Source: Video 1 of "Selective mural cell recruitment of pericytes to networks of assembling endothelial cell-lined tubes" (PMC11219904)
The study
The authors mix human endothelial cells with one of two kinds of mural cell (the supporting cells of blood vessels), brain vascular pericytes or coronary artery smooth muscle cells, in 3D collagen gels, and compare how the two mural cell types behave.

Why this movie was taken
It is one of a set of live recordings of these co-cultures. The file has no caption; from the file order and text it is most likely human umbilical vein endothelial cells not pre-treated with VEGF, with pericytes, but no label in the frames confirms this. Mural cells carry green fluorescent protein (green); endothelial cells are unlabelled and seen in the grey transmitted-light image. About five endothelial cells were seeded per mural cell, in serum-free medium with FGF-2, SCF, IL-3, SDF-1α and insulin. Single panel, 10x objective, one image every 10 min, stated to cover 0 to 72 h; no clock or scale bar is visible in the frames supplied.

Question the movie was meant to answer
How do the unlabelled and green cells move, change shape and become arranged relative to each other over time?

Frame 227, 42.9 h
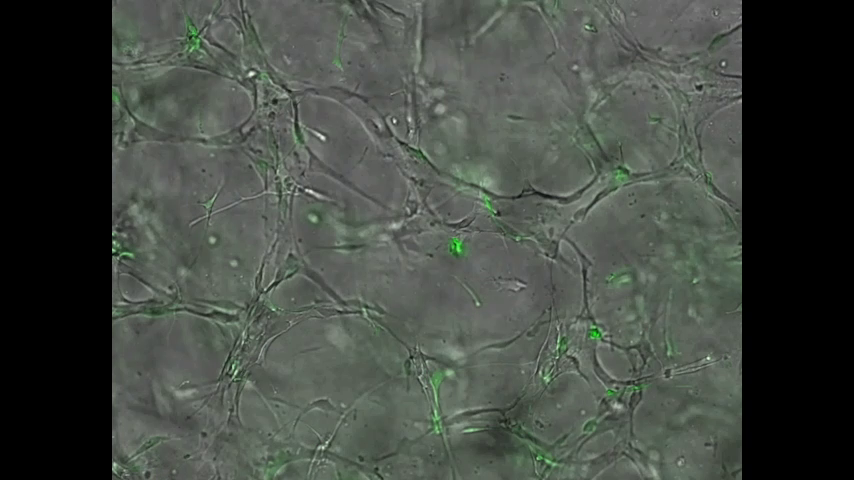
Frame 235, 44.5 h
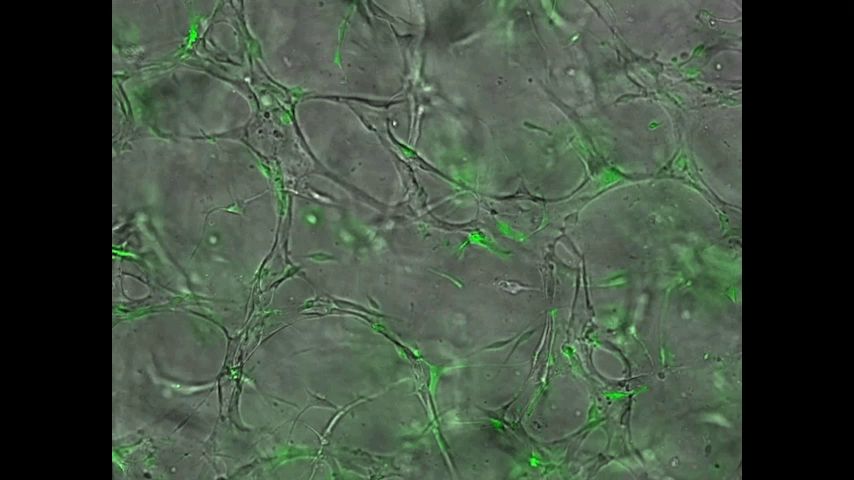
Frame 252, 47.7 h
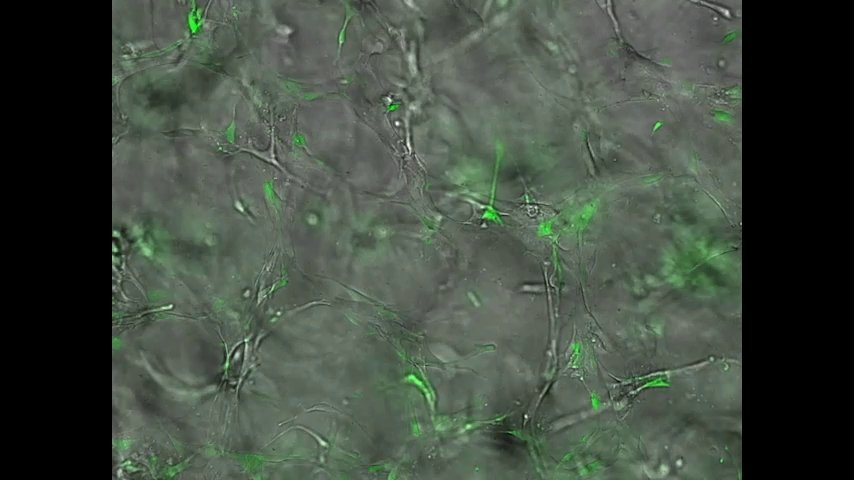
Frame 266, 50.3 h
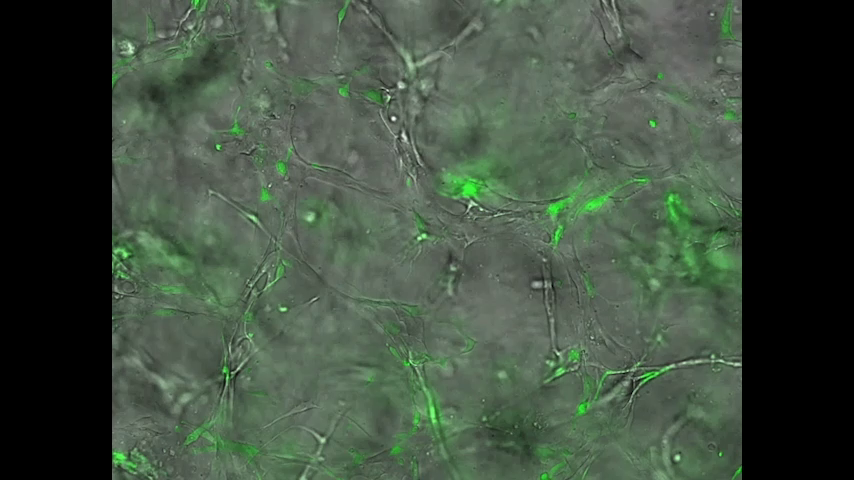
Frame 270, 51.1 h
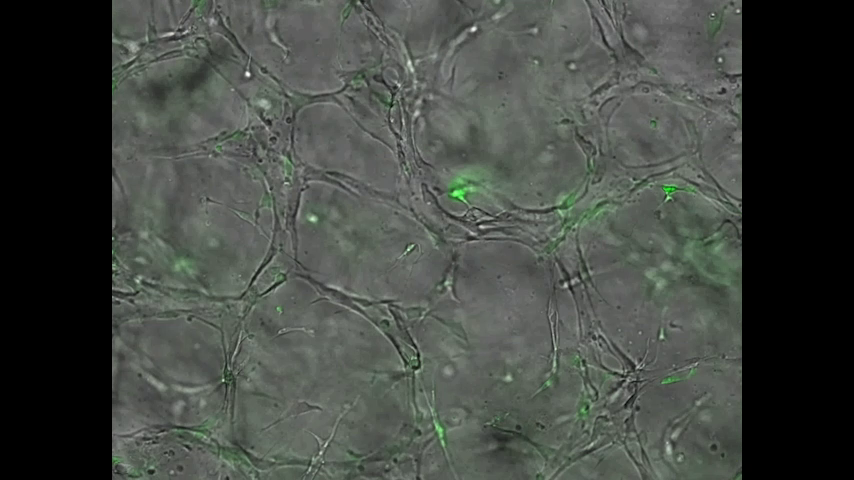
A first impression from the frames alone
A long mural process spans a gap that an endothelial strand later bridges on nearly the same line. Seen: from about 35.0 to 44.5 h a very thin, straight, faintly GFP-positive process runs from the mural cell at the lower-central node across open collagen toward the right-hand cords. From about 55.5 h a thin strand grows sideways from the same node through the same gap, appears to meet the vertical cord by 63.1 h and is still there at 69.9 h. Known: cell processes can align collagen and leave proteolysed or matrix-coated tracks. Inference: the mural cell may pioneer a route that endothelium uses many hours later, the reverse of mural cells following endothelial tunnels. Chance or a pre-existing collagen fibre could also place both on one line, and the link between them is not continuous through the focal changes at 47 to 53 h. An unlabelled spindle also crosses this gap around 43 to 47 h and could have made the track.

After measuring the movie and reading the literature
New vessel strand does not retrace pericyte process
In the one gap examined, a pericyte-like green cell stretched a long thin arm across and withdrew it, and hours later an unlabelled strand bridged the same gap from a different starting point along a crossing line, so this movie gives no good evidence that the arm marked the path.

The first reader saw a faint mural-cell process cross a gap between two endothelial cords, and an unlabelled strand bridge that gap many hours later on nearly the same line, and asked whether the mural cell might pioneer the route. The tests that would settle this (depth, collagen, endothelial label, ablation) cannot be run on this movie. The one that can, overlaying registered paths, went mostly against it. Everything below is one process and one strand in one gap.

Both structures are real. A green cell at the left node pushes an arm rightwards at frames 159-161. By about 34 h it spans the gap, at frame 191 it reaches a green cell on the far cord, and it is still whole at 44.5 h. Profiles show a clear green excess in six of seven frames, weak at 227. It breaks up at frames 238-247. At about 53.4 h a new strand without detectable green starts from the same node, meets a green protrusion from the right cord around frames 302-310, and looks joined by about 62-63 h.

The two lines do not match along their length. Two gel specks moved only 2-3 px per axis between the events. The strand leaves about 16 px (roughly 23 um) above the process and differs by about 11 degrees. Its growing tip was 10-23 px off that line. Against my reading, the paths coincide within about 3 px at the right end. A random-line model, whose limits I chose, gives so small an average separation in 30-44% of draws.

Continuity is not seen either. Other cells entered and left the gap, and for about 2.5 h no strand was visible near either line, judged by eye through focus changes.

Other movies give no support, by eye: in Video 5 one long process was not replaced by a strand; in Video 2 one strand formed with no earlier mural process visible, and a green cell then moved along it, the order the Davis group describes.

The source paper uses these movies only to show recruitment; I viewed Figures 4 and 8, not 5. The idea is published: pericyte nanotubes bridging vessels were proposed to guide sprouts, and a review lists guidance among debated roles. Nothing is left as new.

What is seen is order and position; cause is untested. Weak guidance toward the same gap or arrival site cannot be excluded. I judge independent bridging most likely, about 75%.

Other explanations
1) Mural process pioneers the route (~5%). For: correct order, same gap, convergence at the far end. Against: the growing tip runs 10-23 px off the line and the process is gone ~35 frames (~6.6 h) before the strand starts. 2) Shared tension or aligned collagen between two contractile nodes gives both a similar general direction (~12%). For: both run roughly node to node. Against: 11 deg difference; no collagen image. 3) An intermediate cell, the oblique spindle or the second down-right process at 252-260, laid the track (~5%). For: they occupy the left part of the gap between the two events. Against: they withdraw before ~268 and were not shown to match the strand. 4) Focus: the process persisted out of plane and thickened into the strand (~3%). For: focal steps, single plane. Against: it shortens visibly at 238-247 and a new growing tip is seen at 282-310. Separately, a green protrusion from the right cord meets the strand tip at 302-310, so mural contact at arrival is possible, but that is another claim.

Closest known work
Nearest: PMC6173884 (opened by keyword): thin pericyte tunnelling nanotubes bridge facing vessels and sprouts in fetal human cortex and glioblastoma; it proposes that they guide sprout recognition and collateralisation, and quotes Bar that filopodia may establish bridges 'which later become canalized'. Same: a long mural process between vessels and the idea proposed here. Differs: fixed tissue, no time order. A live case in register would be new beside it; this event is not in register, so nothing is left as new. PMC12321763 (opened): review of bridging pericytes listing guides for angiogenesis among debated roles. PMC9441561 (opened): the usual order in this assay, endothelial guidance tunnels first, pericytes moving along them. PMC7817247 (opened): in wounded 3D co-cultures fibroblasts fill the void while endothelial cells stay at the edge; stromal-first at tissue scale. PMC6770602 (opened): pericytes and endothelial cells move independently in sprouts. PMC8484481 (abstract only): collagen fibres guide capillary regrowth in zebrafish.

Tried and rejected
Automatic ridge tracing of the process failed at frames 224-235 because it jumped to the brighter spindle; for those frames I used points read by eye. The kymograph along the process line did not resolve the thin process, so it cannot show absence; perpendicular profiles do detect it, but were not run on the empty interval, which was judged by eye. Global drift by phase correlation was small (2-4 px cumulative) but follows moving cells, so two local specks were used; they cover only the middle of the gap. The Video 2 strand first looked like a repeat at frame 210; earlier frames showed the strand came first and the green cell followed.

